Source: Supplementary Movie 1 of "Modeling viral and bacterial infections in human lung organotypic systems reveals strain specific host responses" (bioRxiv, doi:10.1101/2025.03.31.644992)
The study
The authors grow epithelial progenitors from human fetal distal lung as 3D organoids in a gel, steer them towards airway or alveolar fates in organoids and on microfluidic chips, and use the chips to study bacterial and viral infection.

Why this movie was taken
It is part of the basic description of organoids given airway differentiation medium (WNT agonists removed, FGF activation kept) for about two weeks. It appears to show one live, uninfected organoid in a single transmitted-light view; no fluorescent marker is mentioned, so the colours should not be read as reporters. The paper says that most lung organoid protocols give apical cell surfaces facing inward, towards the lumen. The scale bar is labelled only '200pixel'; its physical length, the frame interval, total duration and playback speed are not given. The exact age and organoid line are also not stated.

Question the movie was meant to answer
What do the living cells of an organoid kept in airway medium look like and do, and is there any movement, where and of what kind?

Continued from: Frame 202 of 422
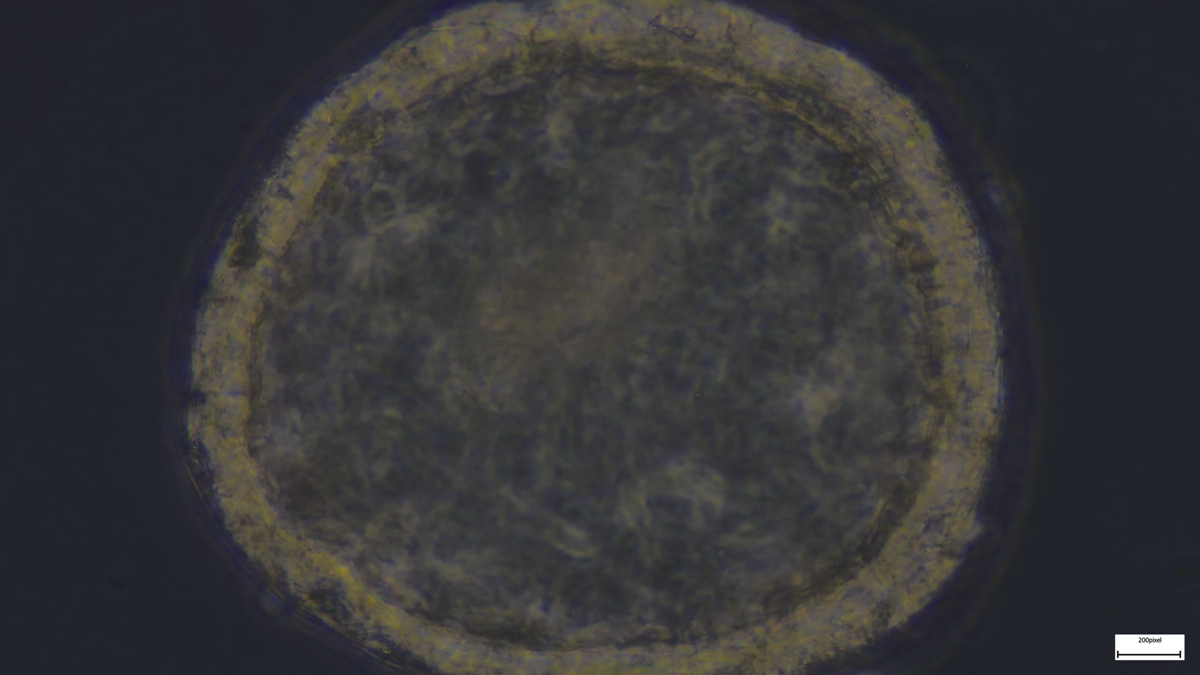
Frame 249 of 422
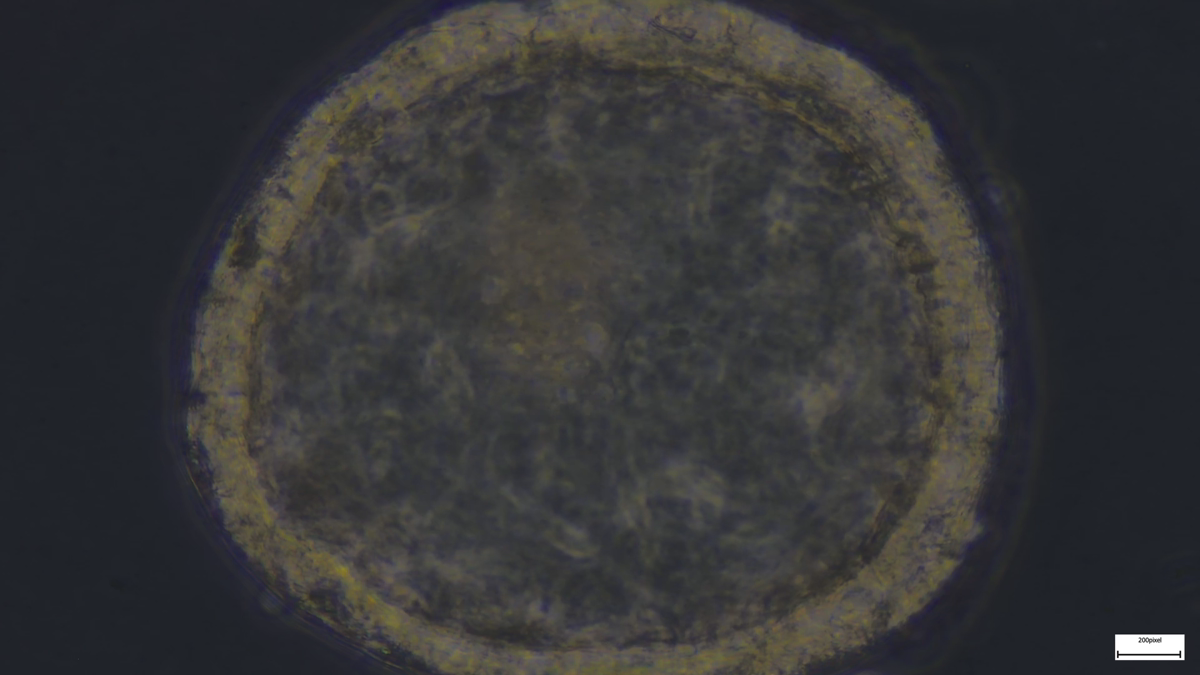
Luminal flow has swung the mucus-like mass upright again, in what looks like a recurring tumble. The oblique band steepens steadily counterclockwise by roughly an eighth of a turn or somewhat more: its upper end moves back toward the nearer side wall while its lower end moves inward. A small speck beneath it travels the same way, inward and then slightly upward. Ring-like bodies, probably shed cells, come into focus in the lower part, within the haze, so the separation I read as possible stretching was more likely tilt in depth.

The mass also stood nearly upright around frames 23 and 132, at similar intervals, but equal spacing does not mean equal turns. Its features turned through nearly a full circle between the first two poses and only about three quarters of one before this one, because the turn has stayed slow, at just under two degrees per frame. A swirl left over from handling would also slow, but the lumen-facing surface still flickers rhythmically in patches without weakening, so probable ciliary beating is still supplying a drive while the wall keeps its place.

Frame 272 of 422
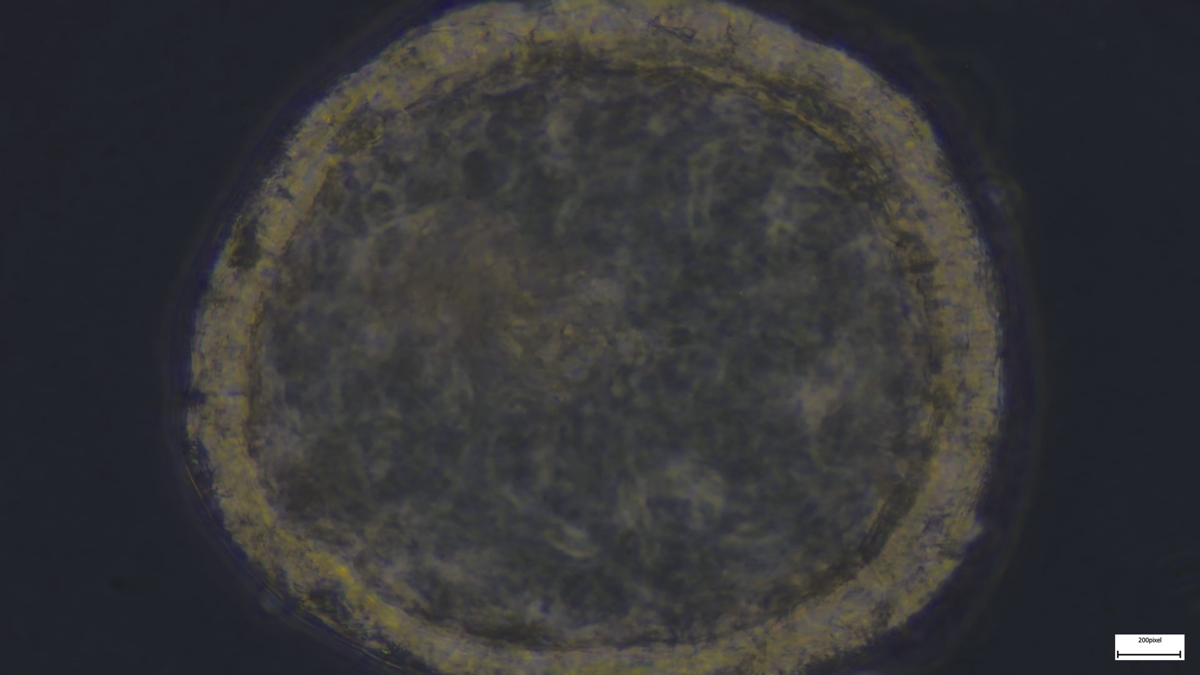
Luminal flow keeps turning the mucus-like mass counterclockwise, and it now repeats the look of an earlier sequence, not just a pose. The hazy upper end swings toward the nearer side wall, sinks and spreads, while the clustered lower end moves inward. A pale clump on the inner flank rises steadily as a smaller one on the outer flank sinks, and the band tilts from upright to strongly oblique. Small ring-like bodies, still most likely shed cells, come sharply into focus in the inner end late in this swing.

Clumps also sharpened after the upright poses at frames 23 and 132, and around frame 150 the haze again lay toward the wall with the clumps on the inner side. The features have turned by only about 250 degrees since then, so the resemblance does not mark a full turn. The mass more likely rides around its small orbit at a different pace from its own tumbling, as a body free in a three-dimensional flow can. The wall stays still and its lumen-facing patches keep flickering, as beating cilia would.

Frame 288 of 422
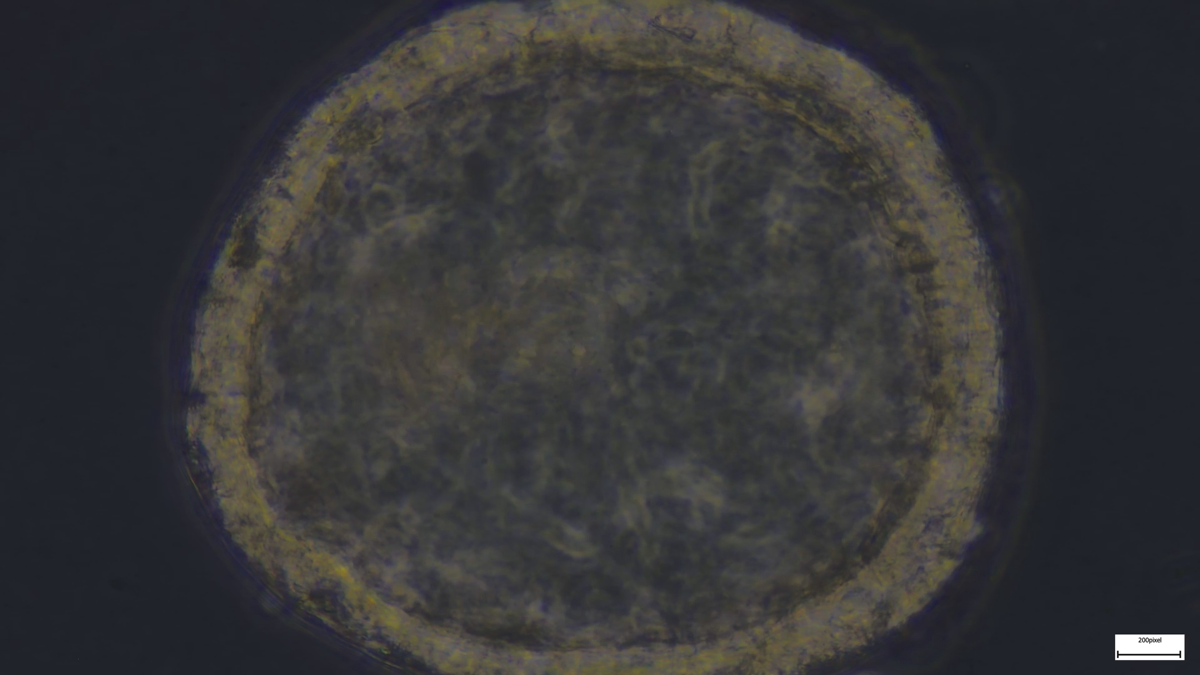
Luminal flow keeps turning the mucus-like mass counterclockwise, and its parts again move in an order seen about 120 frames ago. The haze sinks from the upper flank alongside the nearer side wall. The pale clump on the inner flank slides steadily toward that wall and slightly upward, drawing out into a short arc. Beneath it, a rounded cluster of ring-like bodies stays almost in place while individual bodies sharpen and blur, so it probably lies near the turning centre and tilts through focus. A few bodies sharpen briefly in the sinking haze too.

A rounded group with a string above it, and haze sweeping down beside it, also appeared around frame 165. The features have turned only about two thirds of a circle since then, so this is not the same view after a whole turn, and different bodies may be in focus. The aggregate still holds a clustered and a hazy part, so the soft, deformable body I proposed at frame 202 now looks less likely; mucus binding shed cells would explain that cohesion. The wall stays in place, and rhythmic flicker persists on its lumen-facing side, again fitting ciliary drive.

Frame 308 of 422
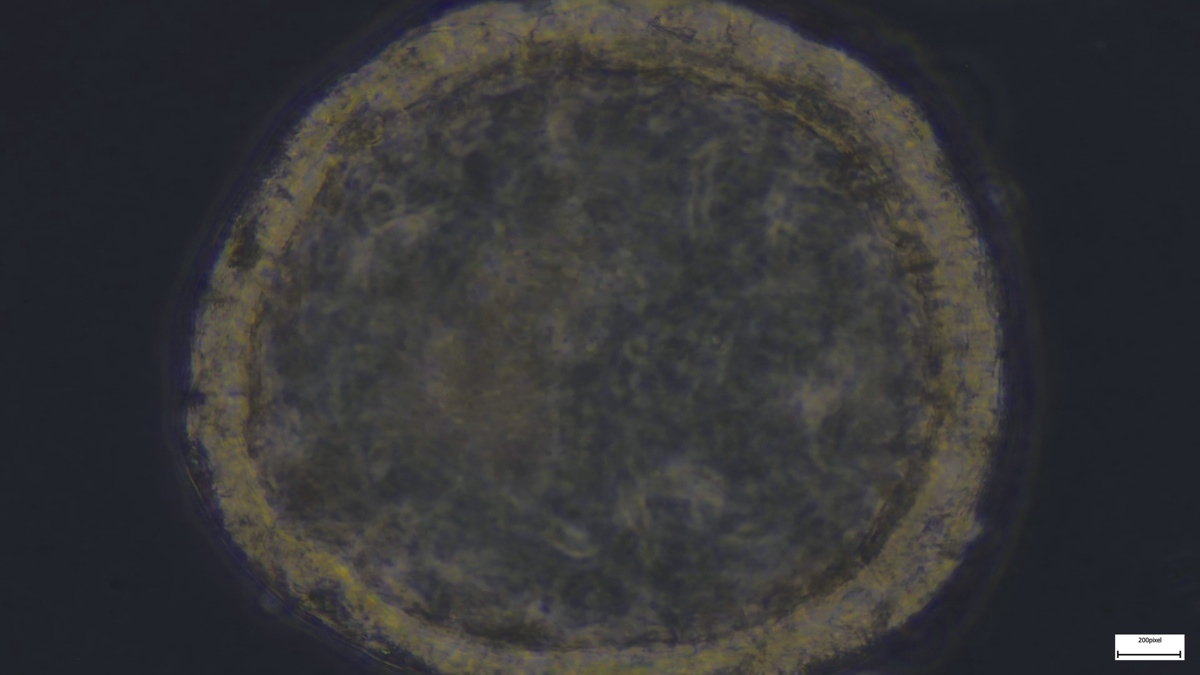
Luminal flow sweeps the mucus-like mass through another part of its counterclockwise turn, and the mass again pivots around its clustered inner side. The haze beside the nearer side wall first sinks, then moves inward beneath the clumps. The upper clump drifts toward that wall, and paler material on the inner flank rises before blurring. One bright spot hardly moves throughout, as expected close to the turning axis.

Inward-moving haze and a nearly fixed inner spot also appeared around frame 179, but the features have turned by about 250 degrees since then, not a full circle. This time the mass ends broad and faint, without clearly closing into the dense, round body noted then. The repeat is therefore inexact, as expected if a similar place on the orbit brings a different side of the mass into view; some softness in the aggregate may add to it.

The wall remains in place and its lumen-facing patches still flicker, so the turning continues beside a surface that probably bears beating cilia.

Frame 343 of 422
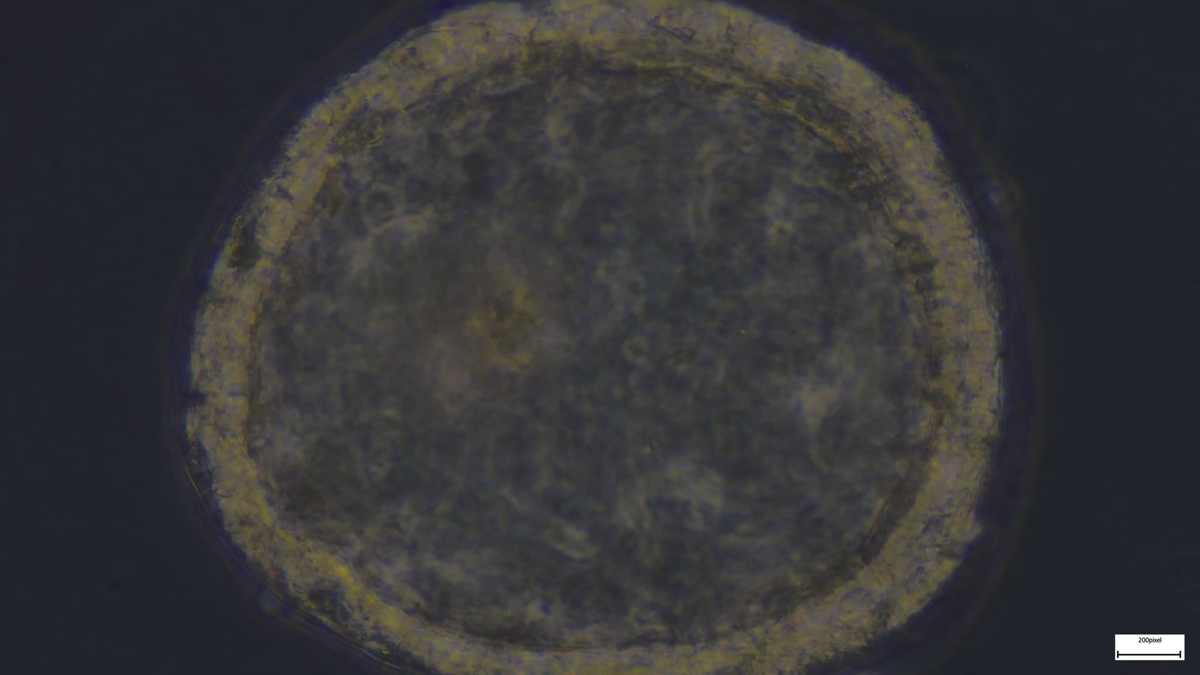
Luminal flow tips the mucus-like mass back toward an end-on view, while a separate particle shows that the circulation is more complex than one eddy around the mass. Clumps first slide across its upper edge toward the nearer side wall, then sharpen and sink inward, continuing the counterclockwise turn. Late on, they merge into a small, dense core with faint haze beside it, as expected when mucus and probable shed cells stack along the light path.

This compact view comes about 165 frames after the one near frame 179, in which time the features have turned most of a full circle. A turn now takes much longer than the roughly 110 to 120 frames it took early on.

Between the mass and the lumen's centre, a fine speck moves toward the mass, descends, then turns away. One flat counterclockwise eddy around the mass would lift it, so it probably rides another part or depth of a three-dimensional flow. Patchy or unevenly oriented cilia could produce that, and the flicker on the lumen-facing surface is indeed patchy, though their beat direction cannot be read. The wall stays still.

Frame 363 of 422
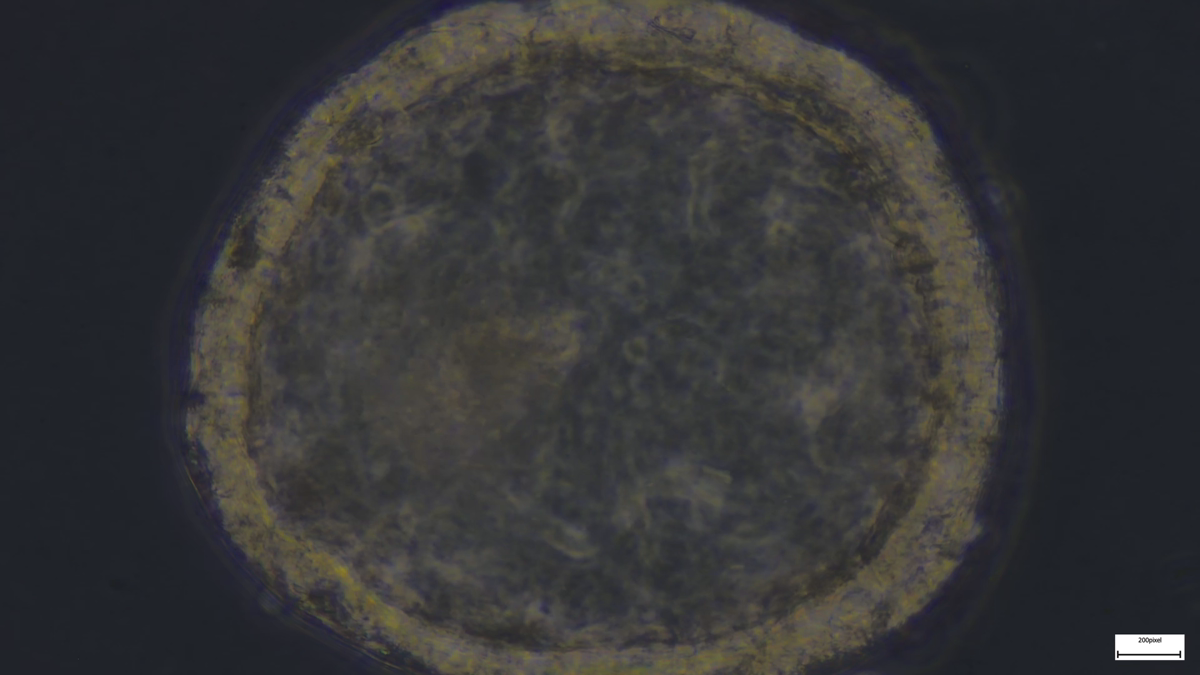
Fluid in the lumen is swinging the mucus-like mass from end-on toward side-on, and free particles now make the wider circulation easier to read. The compact core opens into an oblique band: its clustered end pushes inward as the haze spreads toward the nearer side wall. The inner tip then rises slightly, continuing the counterclockwise turn. Clumps gathering inward with haze on the wall side also appeared around frames 150 and 272, but the turns between these views differ and none is a full circle. They suggest a mostly cohesive aggregate tumbling unevenly, not a regular cycle.

Beside the mass, the fine speck keeps moving away toward the central lumen and slightly down, while a second, higher one drifts the opposite way and slightly up. Together with the first speck's earlier inward, descending path, this fits a second counterclockwise loop in the part of the lumen away from the mass, so that path need not mean an opposing flow. Side-by-side swirls also form over organised ciliary domains in flat human bronchial cultures (PMC5799192). The wall stays still with its lumen-facing patches flickering, so coordinated cilia are the likeliest drive of this wider circulation too.

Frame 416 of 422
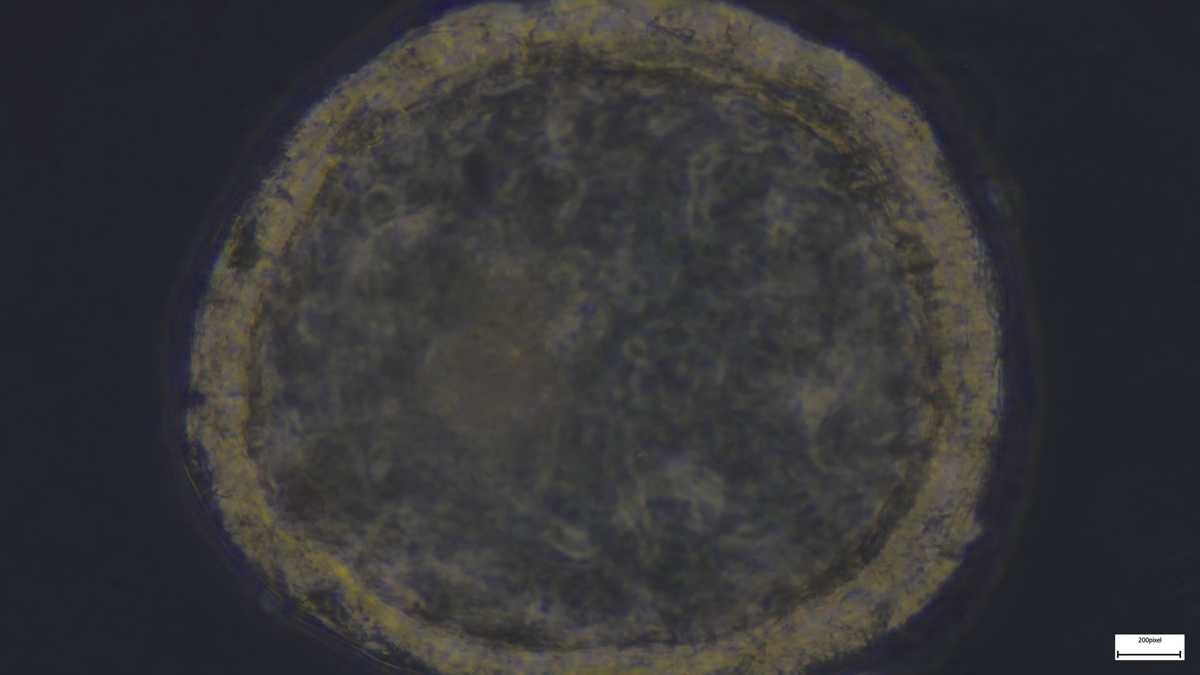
Luminal flow keeps tumbling the mucus-like mass, with no sign of stopping near the movie's end. The oblique band first steepens counterclockwise, and clumps on its inner, upper edge sharpen and slide slightly toward the nearer side wall as the haze rounds up. The band then opens obliquely again, steepens as its lower haze moves inward, and ends as a faint round body with paler haze above and clumps sharp on its inner flank.

The oblique pose therefore returns within about 35 frames. The features now seem to turn faster again, by roughly three to four degrees per frame, but that is still under half a circle, so similar outlines do not mark whole turns. Wobble about a shifting axis, with some deformation of soft mucus and probable shed cells, fits better.

The wall holds its position to the end, while patches of its lumen-facing surface go on flickering about once every three frames. The visible activity is therefore of two kinds, rapid beating at the apical surface, very probably by cilia, and the slower circulation it probably drives. Individual cilia and their stroke direction would need faster, higher-magnification imaging.

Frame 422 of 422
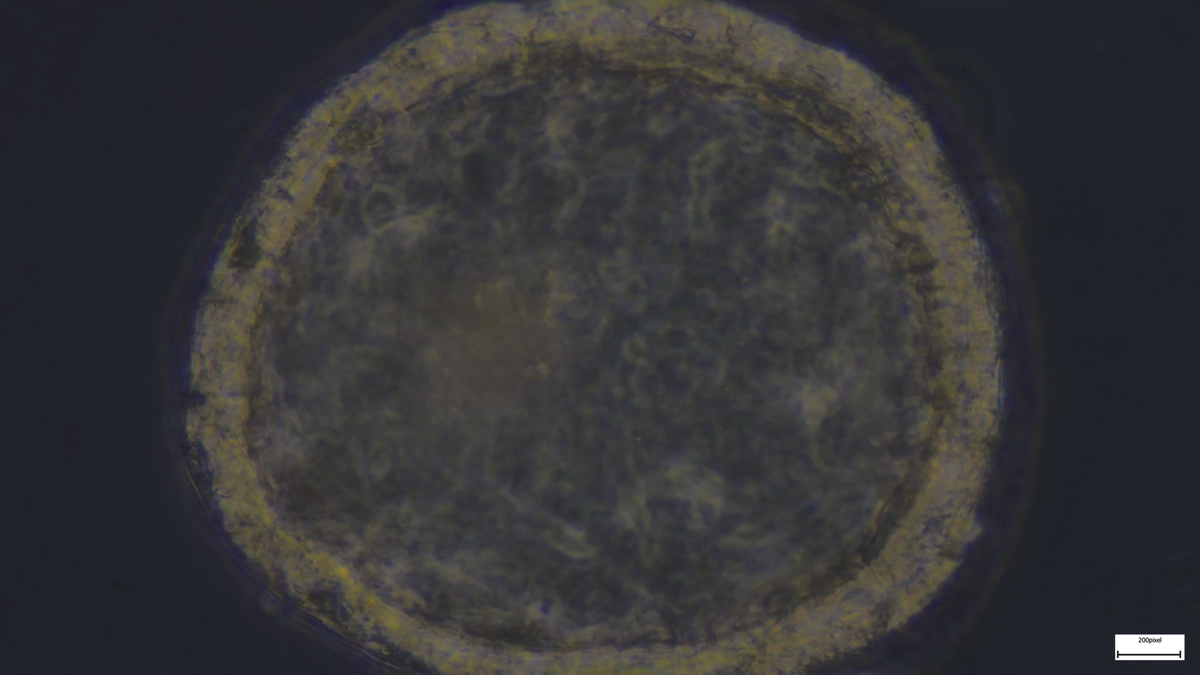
Luminal flow is still tumbling the mucus-like mass when the movie ends, so the circulation was never seen to run down. Clumps around it each move as a counterclockwise turn predicts: the upper one creeps toward the nearer side wall and down, one on the inner flank rises slightly, and a bright spot lower down edges toward the lumen's centre and sinks a little. The rounded lower body loses its distinct rim as its haze merges with that around the clumps, probably because it is tilting out of focus, though soft mucus could also be deforming. This span is too short to test the wobbling axis I proposed.

The wall stays in place, and its lumen-facing patches are still changing from frame to frame as strongly as over the movie as a whole, so the probable ciliary beating has not stopped either. A sealed airway cyst with beating cilia on inward-facing apical surfaces would behave this way, trapping its own mucus and probable shed cells in circulation with no way out. That the cilia drive the flow remains an inference, though a strong one.

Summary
This airway-medium organoid is a closed cyst whose epithelial wall encloses fluid and a loose, mucus-like mass, probably holding shed cells. Such epithelium normally seals its lumen and secretes mucus and fluid into it. The wall keeps its place and shape from frame 1 to 422, but its lumen-facing surface flickers rhythmically throughout, in small patches around most of the lumen, each about once every three frames and out of step with distant ones. The gel-facing border does not. This is very probably ciliary beating on inward-facing apical surfaces.

Meanwhile the mass turns counterclockwise as viewed. It went from oblique to upright by frame 23, then compact by 79. It opened and stood steeply by 132, spread around 150 and looked compact again near 179. It lay obliquely nearer the centre at 202, stood upright near 249, was broad and faint at 308, compact near 343, and was still turning at 422. Its features turned by about three degrees per frame up to frame 179, just under two to 249, about two to 343 and probably faster afterwards, roughly three turns in all. Similar poses did not mark equal turns, so the mass tumbles unevenly in three dimensions. Free specks show that the surrounding fluid circulates too. Real times are unknown.

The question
The movie answers most of this. It shows two kinds of movement: fast rhythmic flicker at the epithelium's lumen-facing surface, and a slower, sustained counterclockwise circulation of the luminal contents. The wall itself neither contracts, rotates nor visibly rearranges. Frames 1–23, 79–132 and 202–249 show the turning best; frames 23–60, 102–112 and 330–375 show free particles carried by the fluid. The flicker is present in every interval.

The flicker's place, rhythm and patchiness point to multiciliated cells facing inward, the usual polarity in gel. Individual cilia, their stroke direction and the other cell types cannot be identified. That the cilia drive the circulation is inferred, but it is the best explanation: in other human airway organoids mucus spins when cilia beat, and not when dynein mutations stop them (PMC8647008).

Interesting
About three frames per beat would be roughly 8–10 Hz if the file plays in real time at 25–30 frames per second, close to the 10.1 Hz mean of children's nasal cilia (PMC7545929). The frame interval is unknown and sampling this sparse can mislead, so this is a guess. Recording at 100 frames per second or more, with acetylated tubulin staining of the same organoid, would settle it.

The circulation keeps one direction yet has at least two counterclockwise loops, one around the mass and one beyond it (frames 330–375). Human bronchial cultures form such swirls over domains of ordered ciliary beating (PMC5799192). Ordered patches here are plausible, with moderate confidence; bead tracking in several planes beside beat-direction maps would test it. The turn slowed around frames 179–249 although the flicker did not weaken, so the mass's position or tilt in the flow probably set its speed.

The mass carries ring-like bodies that tilt together (frames 150–165, 272–288). Mucus may bind extruded cells that a sealed cyst cannot clear. Cohesion is fairly likely, but the identity is a guess. MUC5AC and MUC5B, EPCAM, nuclear and viability stains, followed by mucolytic treatment, would test it.

The organoid stays put despite its beating, whereas apical-out airway organoids in suspension are propelled by their outer cilia (PMC9089294). Inward-facing cilia and gel anchorage could both explain this. Polarity staining, and imaging before and after gel removal or polarity reversal, would separate them.

